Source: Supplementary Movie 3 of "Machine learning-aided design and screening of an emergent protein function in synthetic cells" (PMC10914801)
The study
The authors use a machine-learning model to generate artificial variants of MinE, a bacterial protein that works with MinD, ATP and the membrane to organise where E. coli divides. They screen the variants by computer, then in lipid droplets, then in living bacteria.

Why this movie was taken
It is part of the test in living cells. E. coli lacking their own minD and minE genes (strain HL1) carry a plasmid encoding one artificial variant, synMinEv25, together with MinD tagged with mGreenLantern. Green shows where MinD is; MinE itself is not labelled. Expression was induced with IPTG and the live cells were imaged on an agarose pad by confocal microscopy at room temperature. Single panel, a wide field with many cells. Frames are 5 s apart; the printed clock is mm:ss and runs from 00:00 to 08:15. Scale bar 10 µm.

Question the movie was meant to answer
How is MinD distributed in these cells over time when synMinEv25 takes the place of natural MinE, and what do the cells look like?

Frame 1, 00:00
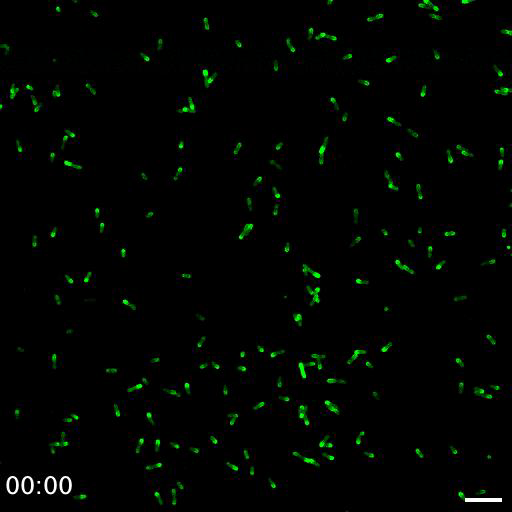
These E. coli carry a rebuilt Min system, the protein pair that helps place division. In work on the natural system, MinD bound to ATP dimerises and inserts into the inner membrane, where it recruits more MinD. MinE then binds, triggers ATP hydrolysis and releases MinD, which recharges with ATP in the cytoplasm and rebinds at the opposite pole. Repeated pole-to-pole switching keeps average MinD lowest at midcell, and MinC, which rides on MinD, blocks FtsZ rings elsewhere. Here the only MinE is synMinEv25, so the test is whether an artificial protein can drive this cycle. mGreenLantern reports MinD alone, so MinE's action must be inferred.

MinD is already unevenly distributed: many cells hold a bright cap at one pole that fades toward the other, while some show signal at both ends or along much of their length. With no MinE activity, MinD would be expected to coat the whole membrane, so the caps suggest that synMinEv25 is acting. One frame cannot tell a moving cap from a fixed one. Most cells are short rods a few micrometres long, with few long ones, arguing against widespread division block. Brightness differs between cells, probably from uneven plasmid expression.

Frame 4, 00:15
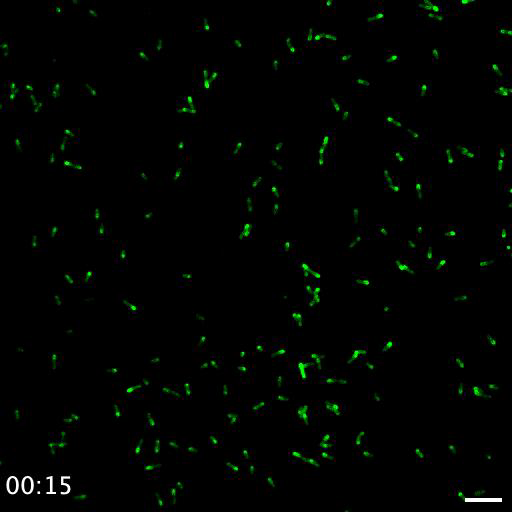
MinD is now changing poles, which supports active cycling by synMinEv25 rather than fixed caps. In several isolated rods the bright cap at 00:00 has faded by 00:15 and the opposite pole has brightened, while the cell body stays in place, so the cells have not simply flipped. In one rod left of the field's centre, MinD is spread toward both ends at 00:05 and is concentrated at the new pole by 00:10. That order fits membrane release at the old cap, fast diffusion through the cytoplasm and rebinding at the far end. Hydrolysis stimulated by synMinEv25 is the probable trigger, although this MinE is unseen.

Neighbouring cells are out of step: some switch while others keep the same bright pole, as expected if each cell runs its own cycle. The steady ones may be between switches, slower or stalled. One transfer shows reversal, not yet a regular oscillation; a return to the first pole is needed to measure a period.

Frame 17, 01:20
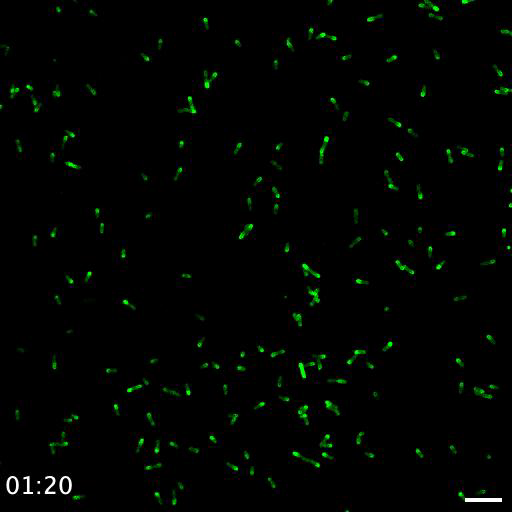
SynMinEv25 now appears to sustain repeated oscillation, because MinD has returned to a pole it had left. In the isolated rod left of the field's centre, MinD caps one pole at 00:15, the opposite pole at 00:35, the first again at 01:00 and the opposite again at 01:20. One cycle therefore takes about 45 s, within the tens-of-seconds range reported for natural MinDE (median 46 s in PMC11613459). At 00:25 the cap is weakening and MinD is spread more evenly along this rod, fitting a handover by release and rebinding rather than a sliding cap.

This is the general behaviour, not a special cell: MinD has by now capped both poles in turn in essentially every rod that can be seen separately. Tempo varies. In a longer rod just above the crowded group, MinD holds the upper pole at 00:20-00:40 and the lower at 00:45-01:10 and is only now returning, so its cycle is nearer 60 s. A few of the shortest rods kept their first cap for 50-60 s before switching, so a steady cap over a few frames does not mean a stalled cell. Sharper focus after 01:00 shows MinD tracing cell edges, as expected for membrane binding.

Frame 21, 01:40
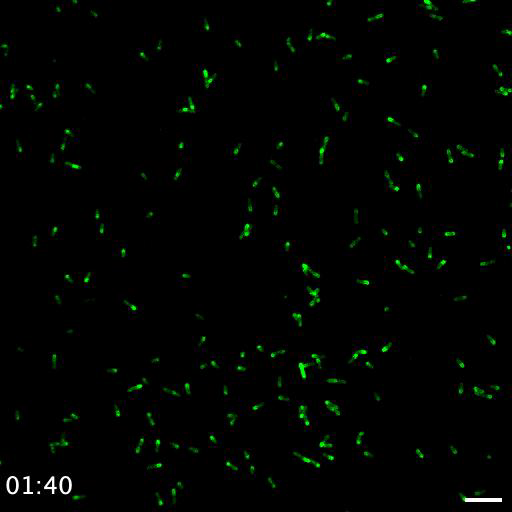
SynMinEv25 keeps MinD cycling, and a long rod shows that end-to-end signal can hide two separate clocks. In the isolated rod left of the field's centre, MinD holds one pole at 01:20 and 01:25, appears at both ends at 01:30, and by 01:35 has left the old pole for the other. That handover takes about 10 s and leaves the cycle near 45 s, so the rhythm is holding.

In a long rod above the field's centre, about 9 µm end to end, MinD sits at the upper end through 01:20 and in the middle from 01:25 to 01:40. In work on natural MinDE, long cells can fit extra MinD zones as a standing wave, with both ends loading together opposite the middle. Here the lower end does not follow that rule: it is lit with the middle at 00:00-00:10 and 01:25-01:35, but with the upper end at 00:15-00:20. Two abutting cells are therefore more likely, a longer upper one whose lower pole makes the 'middle' zone and a shorter one below it. The membrane and septum are unlabelled.

Half a cycle lasts only about 20 s, so the rods that keep one bright pole over this interval need not be stalled.

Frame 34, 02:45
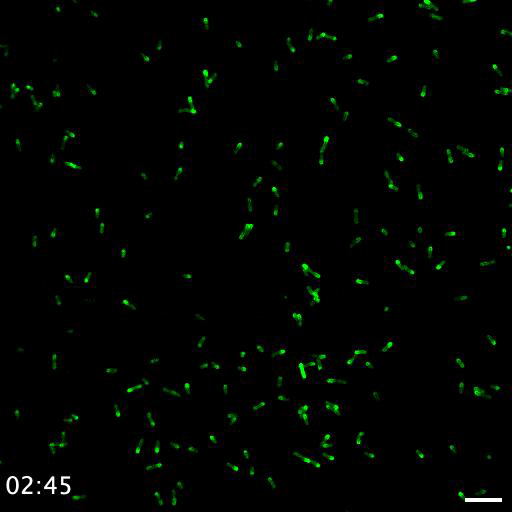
SynMinEv25 sustains pole-to-pole cycling, while the long rod above the field's centre keeps behaving like two cells. In its upper part, MinD goes from the middle zone to the upper end by 01:45-01:50, back by 02:10-02:25 and to the upper end again from 02:30. The lower end lights with the middle at 02:10-02:15 and with the upper end at 02:40-02:45, so it keeps its own time. One standing wave would tie both ends together; separate MinD pools on either side of a septum fit better.

In the isolated rod left of centre, MinD loads the same pole at 01:40 and 02:25, is mostly absent there from 01:55 to 02:05, and has left again by 02:45. The period of about 45 s is therefore holding, which suggests steady ATP-fuelled turnover.

Two of the shortest rods, roughly 2.5-3 µm, behave differently: one up and left of centre has kept its lower cap since 01:40 and one in the lower half its upper cap since 00:50. In other work, fully tagged and overexpressed MinD in cells below about 2.7 µm stays at one pole and switches at random (PMC4446092), so short length is a likely cause. The brightest rod in the crowded group below centre keeps MinD along most of its length. Excess MinD may be outpacing synMinEv25 there, though signal saturation could hide a weaker oscillation.

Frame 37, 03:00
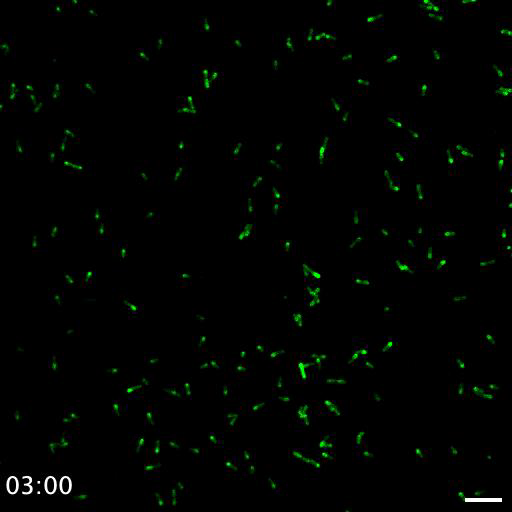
SynMinEv25 keeps driving the handovers. In the isolated rod left of centre, MinD still caps one pole at 02:45, shows at both ends at 02:50 and favours the opposite pole by 02:55, where it stays at 03:00. This handover takes about 10 s, much less than the roughly 45 s cycle. Caps therefore probably persist until enough MinE has built up on them, then MinD is released and rebinds quickly at the far end.

In the long pair above centre, MinD holds the upper end through 02:50 and has moved to the middle zone, probably the upper cell's other pole, by 02:55. The lower end is lit at 02:40-02:55, overlapping both states. Another long rod or pair, right of centre, also goes from both ends to the middle here, but its ends are not tied together: only the lower end was lit at 01:05-01:15, and only the upper with the middle at 01:30-01:40. It is therefore also likely to be two abutting cells that happen to be in step now.

The brightest rod below centre still holds MinD along its length while nearby rods switch, so its behaviour probably reflects conditions inside that cell, such as excess MinD.

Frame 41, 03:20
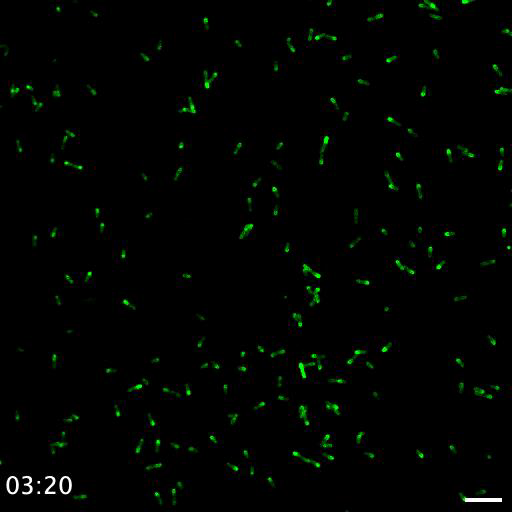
SynMinEv25 drives another half-cycle on schedule. In the isolated rod left of centre, MinD stays on one pole through 03:10, occupies both ends at 03:15 and favours the opposite pole by 03:20. The previous handover was at about 02:50, so this gap of 20-25 s keeps the full cycle near 45 s. A regular long hold and quick transfer fit repeated build-up of MinE on the cap followed by rapid MinD release, although MinE is unseen.

In the long pair above centre, MinD remains in the middle zone through 03:10, then both ends are lit from 03:15, the upper one more strongly. This time the two probable cells load their outer poles together, which they did not at 02:10. In the long rod or pair right of centre, the lower end lights by 03:10-03:15 and the upper only at 03:20, again as expected if two cells keep separate time.

In a long rod or pair near the bottom, the lower end has stayed lit since 01:00, while in the rest MinD alternates between the upper end (03:00-03:20 now) and the middle. The lower part is probably a separate cell whose cap is holding. The field-wide dimming at 03:10 is probably focus drift, not MinD loss.

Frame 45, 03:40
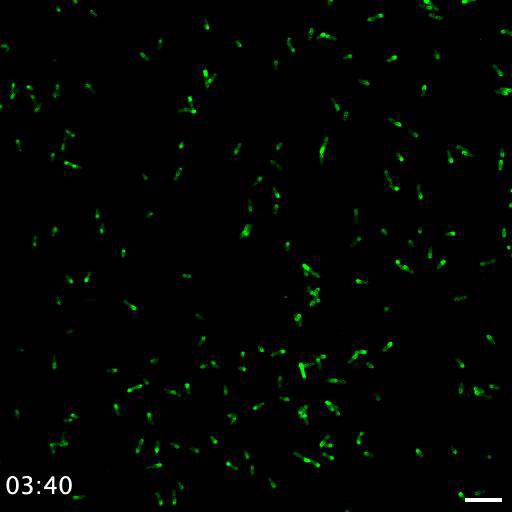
SynMinEv25 completes another turn, and joined cells keep different tempos. In the long pair above centre, MinD holds the upper end through 03:30 and is concentrated in the middle zone at 03:40. It last gathered there at 02:55, so the upper part's cycle is about 45 s, close to the isolated short rod's. The lower end, by contrast, has lit about every 38 s since the start. Two periods inside one outline are hard to explain by a shared cytoplasm and favour two cells. The isolated rod left of centre hands over on time, with MinD favouring the opposite pole by 03:40.

In two rods to the right of the long one, MinD is at one pole at 03:25 and favours the other by 03:35-03:40, one of them showing both ends at 03:30, again fitting quick release and rebinding.

In the long rod or pair near the bottom, MinD has faded from the upper end and built up in the middle again, its fourth such move, about one minute per cycle. The lower end has not released its MinD since 01:00. So one part cycles slowly while the other holds a fixed cap, as two abutting cells with different MinE:MinD ratios could do. The brightest rod below centre remains filled along its length.

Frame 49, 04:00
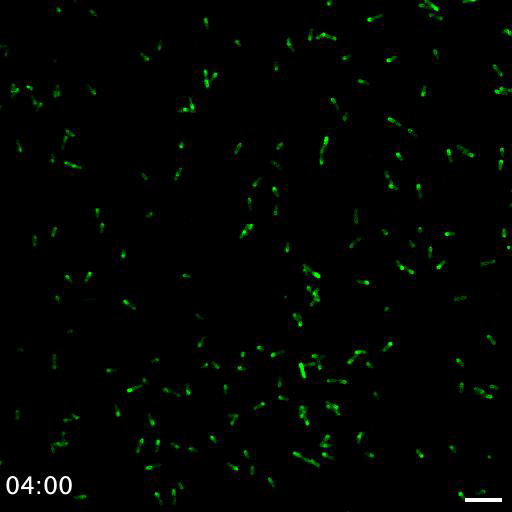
SynMinEv25 takes MinD through another half-cycle. In the isolated rod left of centre, MinD holds its pole through 03:50, shows at both ends at 03:55 and favours the other pole by 04:00, about 20 s after the last handover. In the long pair above centre, MinD stays in the middle zone through 03:55 and is at the upper end by 04:00. The lower end lit earlier, at 03:50, while the middle was still full, so its MinD did not come from the middle zone.

In another long rod or pair, just right of the brightest rod below centre, MinD spreads inward and gathers in the middle until 03:45, then favours one end by 03:55-04:00. It had moved MinD from end to end until about 03:00, so its pattern may be changing.

In the long rod or pair near the bottom, MinD leaves the middle and reloads the upper end by 04:00. At the same moment the lower end finally empties after a three-minute hold, with MinD shifting inward. A single standing wave should load both ends together, so this favours two abutting cells cycling separately, the lower one switching rarely.

The brightest rod still keeps MinD along its length while its neighbours switch, so the failure to cycle visibly probably lies in that cell's protein levels.

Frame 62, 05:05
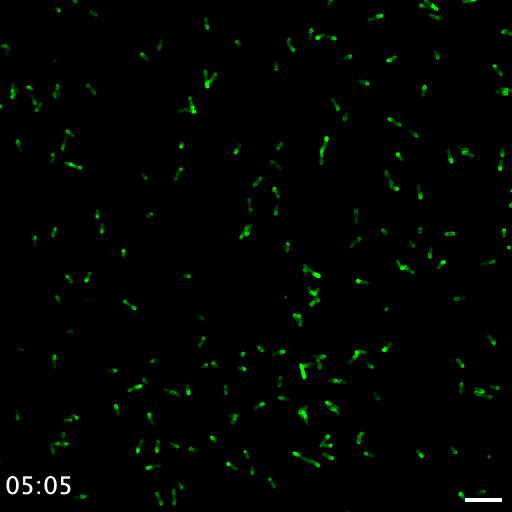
SynMinEv25 has now kept MinD cycling for five minutes with no obvious damping, which implies a continuing ATP supply. In the isolated rod left of centre, MinD favours the upper pole at 04:00, the lower pole by 04:30, the upper again by 04:55 and is moving back at 05:05, still fitting a cycle of roughly 45 s.

One rod changes its pattern. In the 6 µm rod just right of the brightest one, MinD went from one end to the other until about 03:00. Now it loads both ends at about 04:25-04:45 and the middle at 05:00-05:05. In other work, MinD makes this change from pole-to-pole to ends-and-middle in cells longer than about 5.4 µm or around septum closure (PMC4446092). This cell is therefore probably long enough for an extra zone or close to dividing.

Tempo differs between cells. In a bright rod just above the crowded group, MinD caps the lower pole at 04:00-04:10, dominates the upper at 04:30-04:45 and is back by 05:05, a cycle of about 60 s. Less synMinEv25 per MinD, or its greater length, could slow it.

In the long rod or pair near the bottom, the upper part goes to the middle at 04:30-04:45 and reloads its end by 05:05, as the lower part switches back to its outer end. The brightest rod still does not visibly cycle. The dimming near 04:20 is field-wide, probably focus drift.

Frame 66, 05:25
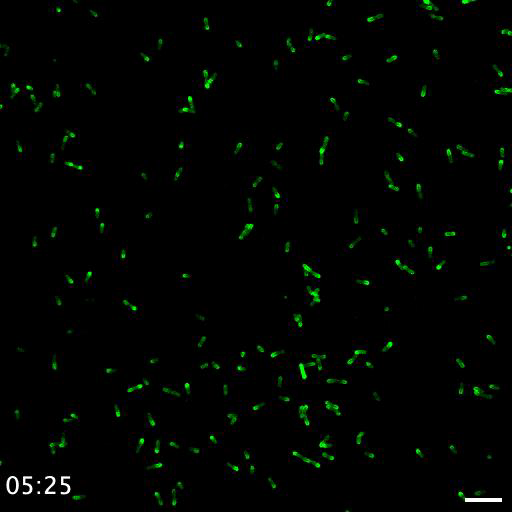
SynMinEv25 continues to turn the cycle in both short and long cells, and each cell keeps its own phase. In the long pair above centre, MinD is in the middle zone from 05:10 to 05:25, and over the same time the lower end is lit as well. A standing wave would keep that end dark, so the two-cell reading strengthens: two neighbouring outlines, each with MinD at its lower pole.

The rod just right of the brightest one repeats its new pattern, holding MinD in the middle through 05:15 and at both ends by 05:25. Its two ends now load together, unlike before 03:00, when they took turns. Neighbours moving at different moments rule out focus drift and any shared external timer, and fit a reaction confined within each envelope.

The bright rod above the crowded group keeps its lower cap through 05:15-05:20 and MinD fills both ends at 05:25. Its previous upper phase began by about 04:30, so a cycle near 60 s still holds. In the long rod or pair near the bottom, the upper end and lower end both stay lit through 05:25. The brightest rod remains filled, probably because MinD is in excess.

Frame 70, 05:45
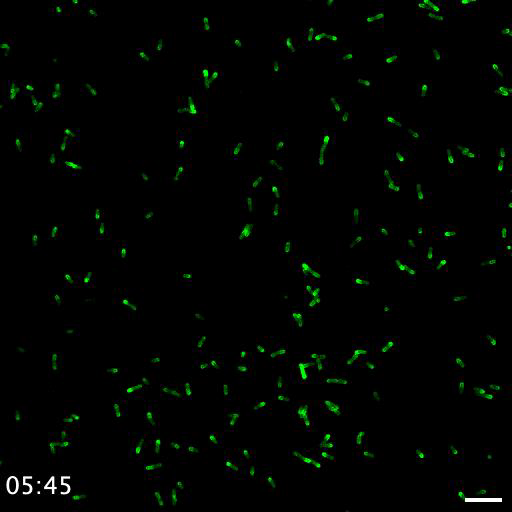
SynMinEv25 keeps MinD cycling, and each cell still runs its own clock. Two short rods lying side by side at lower left switch at different moments. In one, MinD caps the upper pole at 05:25, is leaving it by 05:35-05:40 and favours the lower pole by 05:45; in its neighbour, MinD reached the upper pole at 05:30 and is still there at 05:45. The neighbour thus trails by roughly 10 s, about a quarter of a cycle. Such separate timing a few micrometres apart fits a reaction confined within each envelope.

In the long pair above centre, MinD leaves the middle zone for the upper end by 05:30, and the lower end lights only at 05:45, as two cells with different periods would do. The upper cap is the stronger, probably because that cell holds more MinD.

In the long rod or pair near the bottom, MinD leaves the upper end and builds up in the middle from 05:30, while the lower end stays lit. The lower cap has not moved since 05:05, so this is better read as a slowly cycling cell beside one that holds its cap than as incomplete clearing of one cell. The brightest rod stays filled.

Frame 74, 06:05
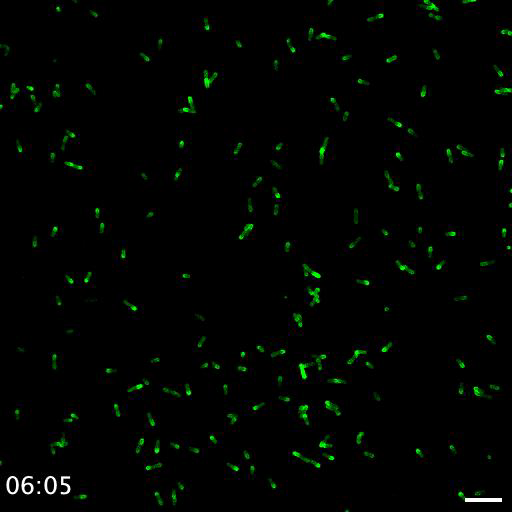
SynMinEv25 carries MinD through another half-cycle, with no sign of damping after six minutes. In the isolated rod left of centre, MinD leaves the upper pole and favours the lower by 06:00. A short rod right of the crowded group shows the step clearly: MinD holds one pole through 05:50, occupies both at 05:55 and favours the opposite pole by 06:00, again fitting fast release and rebinding.

In the bright rod above the crowded group, MinD shifts from the upper pole to the lower over 05:50-06:00. It last made this move at about 04:55, so the slower cycle of about 60 s persists, suggesting a stable property of that cell, such as its MinE:MinD ratio or its length.

In the long pair above centre, MinD leaves the upper end and gathers in the middle zone by 05:55-06:00 while the lower end is still lit. In the long rod or pair near the bottom, the upper part moves the other way and reloads its end by 06:00. The lower end was lit all along, so the two ends look paired only because one of them is not moving. The brightest rod stays filled.

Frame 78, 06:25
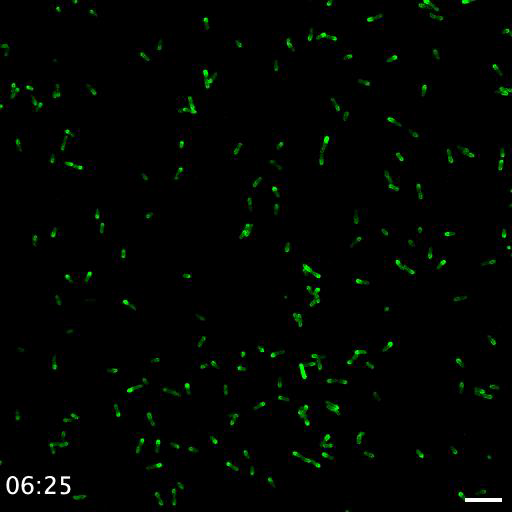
SynMinEv25 drives another half-cycle, and a second rod has changed its pattern. In the isolated rod left of centre, MinD holds the lower pole at 06:05, is at both ends by 06:10 and favours the upper pole from 06:15. In a 5-6 µm rod at the bottom edge of the field, MinD took turns between the poles until 05:35, then gathered in the middle at 05:40-06:15 and now loads both ends at 06:20-06:25. The 6 µm rod right of the brightest one repeats its own middle-to-ends shift. In other work, cells of this length or close to septum closure make such a switch (PMC4446092), and it would leave each half with its own share of MinD.

In the long pair above centre, MinD stays in the middle zone through 06:15, is at the upper end by 06:20, and the lower end lights at 06:25. Other rods hold their pole while these switch, which excludes a shared timer.

In the bright rod above the crowded group, MinD keeps its lower cap until about 06:20 and strengthens at the upper pole by 06:25, one minute after its last such shift. Slow release, perhaps from too little synMinEv25 per MinD, could explain this. The brightest rod stays filled.

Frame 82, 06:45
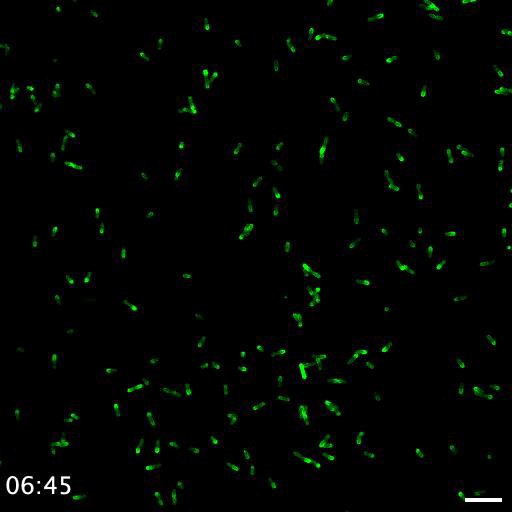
SynMinEv25 completes another half-cycle. In the isolated rod left of centre, MinD favours the upper pole through 06:30 and the lower from 06:35, about 20 s after the last handover. In the long pair above centre, MinD stays at the upper end until 06:35, then gathers in the middle zone by 06:40-06:45. It last did so at about 05:55, so the upper cell's cycle remains near 45 s; the lower end's last two lightings, at 05:45 and 06:25, are only about 40 s apart. In the 6 µm rod right of the brightest one, MinD goes from ends to middle.

The two short rods side by side at lower left both shift MinD from upper to lower pole by 06:35. The neighbour trailed by 10 s or more at 05:30 and now trails by about 5 s, so slightly different periods are probably bringing them into step by chance, without signalling.

The bright rod above the crowded group keeps its upper cap through 06:45, consistent with its slower cycle. In the long rod or pair near the bottom, MinD leaves the upper end for the middle while the lower end stays lit, as in its last cycle. The brightest rod stays filled.

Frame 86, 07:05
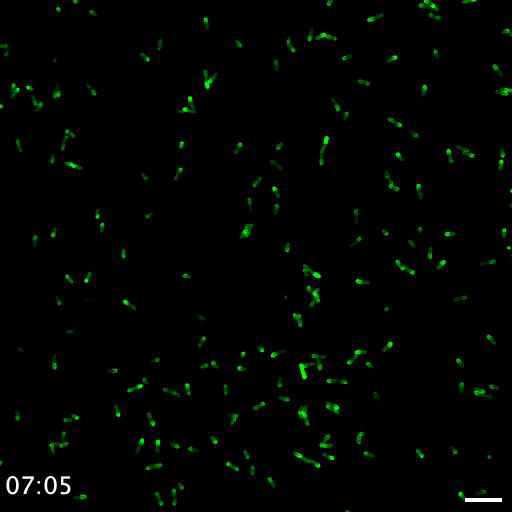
SynMinEv25 drives another half-cycle, and cells hold their own timing. In a short rod right of the crowded group, MinD stays on one pole through 06:55, occupies both at 07:00 and favours the opposite pole by 07:05. Rods farther up and to the right make the same kind of transfer slightly earlier, between 06:50 and 06:55.

In the bright rod above the crowded group, MinD shifts from the upper pole to the lower by 06:55, one minute after its last such move, so its slower cycle persists. In the long pair above centre, MinD holds the middle zone through 06:55, then both ends are lit by 07:05, the upper more strongly. The 6 µm rod right of the brightest one also goes from middle to both ends by 07:00. If that rod is still one cell, average MinD should be lowest between these zones, near the quarter points. MinC, which follows MinD, would then favour division there rather than at midcell; if its septum is already closing, each half would instead mark its own centre. FtsZ is not shown.

The long rod or pair near the bottom reloads its upper end while its lower end stays lit. The brightest rod stays filled.

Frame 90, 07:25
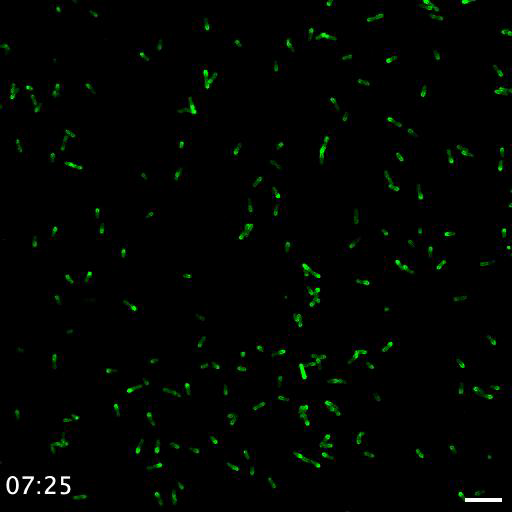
SynMinEv25 completes another turn. In the isolated rod left of centre, MinD holds the upper pole through 07:10, shows at both ends at 07:15 and favours the lower pole from 07:20, about 45 s after the same move at 06:35. In the long pair above centre, MinD lingers at the upper end, then gathers in the middle zone by 07:25, again about 45 s after its last middle phase, while the lower end has already gone dark. The 6 µm rod right of the brightest one also shifts from ends to middle.

The two side-by-side short rods at lower left repeat their upper-to-lower switch, one by 07:20 and the other by 07:25. Staying nearly in step for a whole cycle fits very similar periods, without needing signalling.

In the bright rod above the crowded group, MinD occupies both ends at 07:20-07:25, about a minute after the same stage. Its handover is also slow, as expected if MinD release is weaker there. The brightest rod stays filled.

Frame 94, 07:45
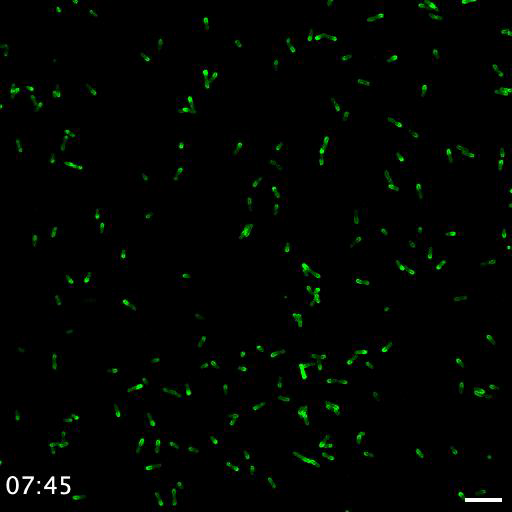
SynMinEv25 drives another half-cycle, moving MinD already present in each cell: one pole empties as the other fills within about 10 s, too fast for new synthesis and degradation to explain. In the isolated rod left of centre, MinD holds the lower pole through 07:30, occupies both at 07:35 and favours the upper from 07:40, about 20 s after the last handover. The two side-by-side rods at lower left also show MinD at the upper pole by 07:40-07:45, so they remain nearly in step.

In the long pair above centre, MinD stays in the middle zone through 07:45 with the upper end starting to fill, while the lower end has been lit since 07:40. The 6 µm rod right of the brightest one goes from middle to both ends.

The bright rod above the crowded group keeps its upper cap, consistent with its slower cycle. In the long rod or pair near the bottom, the lower end empties at 07:45 after holding its cap since 05:05, and its MinD moves inward toward the middle. That is a rare switch in the probable lower cell, not a beat of the minute-long cycle above it. The brightest rod stays filled.

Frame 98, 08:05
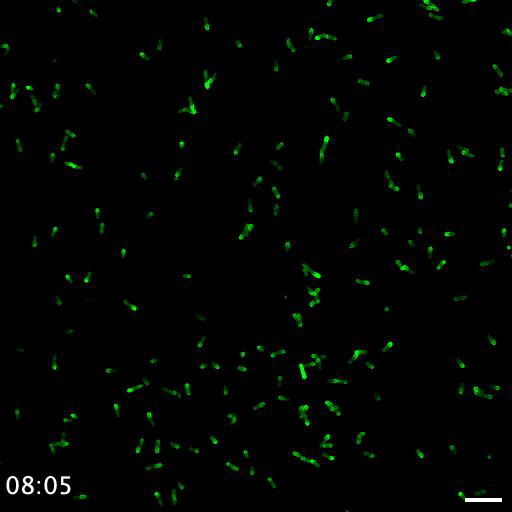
SynMinEv25 carries MinD through another half-cycle, with no visible slowing after eight minutes. In the isolated rod left of centre, MinD holds the upper pole through 07:55, shows at both ends at 08:00 and favours the lower by 08:05, 40-45 s after its last such move. In the bright rod above the crowded group, MinD occupies both ends by 07:50 and favours the lower pole by 08:00, about a minute after the same shift, so fast and slow cells keep their own tempos.

In the long pair above centre, MinD leaves the lower end by 08:00 while the upper stays bright through 08:05. The two ends have drifted in and out of step repeatedly, so this is better explained by two cells with different periods than by delayed release at one end. In the long rod or pair near the bottom, MinD reloads the upper end by 08:05, while the lower part now keeps its MinD near the middle, at its inner end. The brightest rod stays filled.

No followed cell visibly separates, so the movie supports MinD oscillation but cannot show where division occurs.

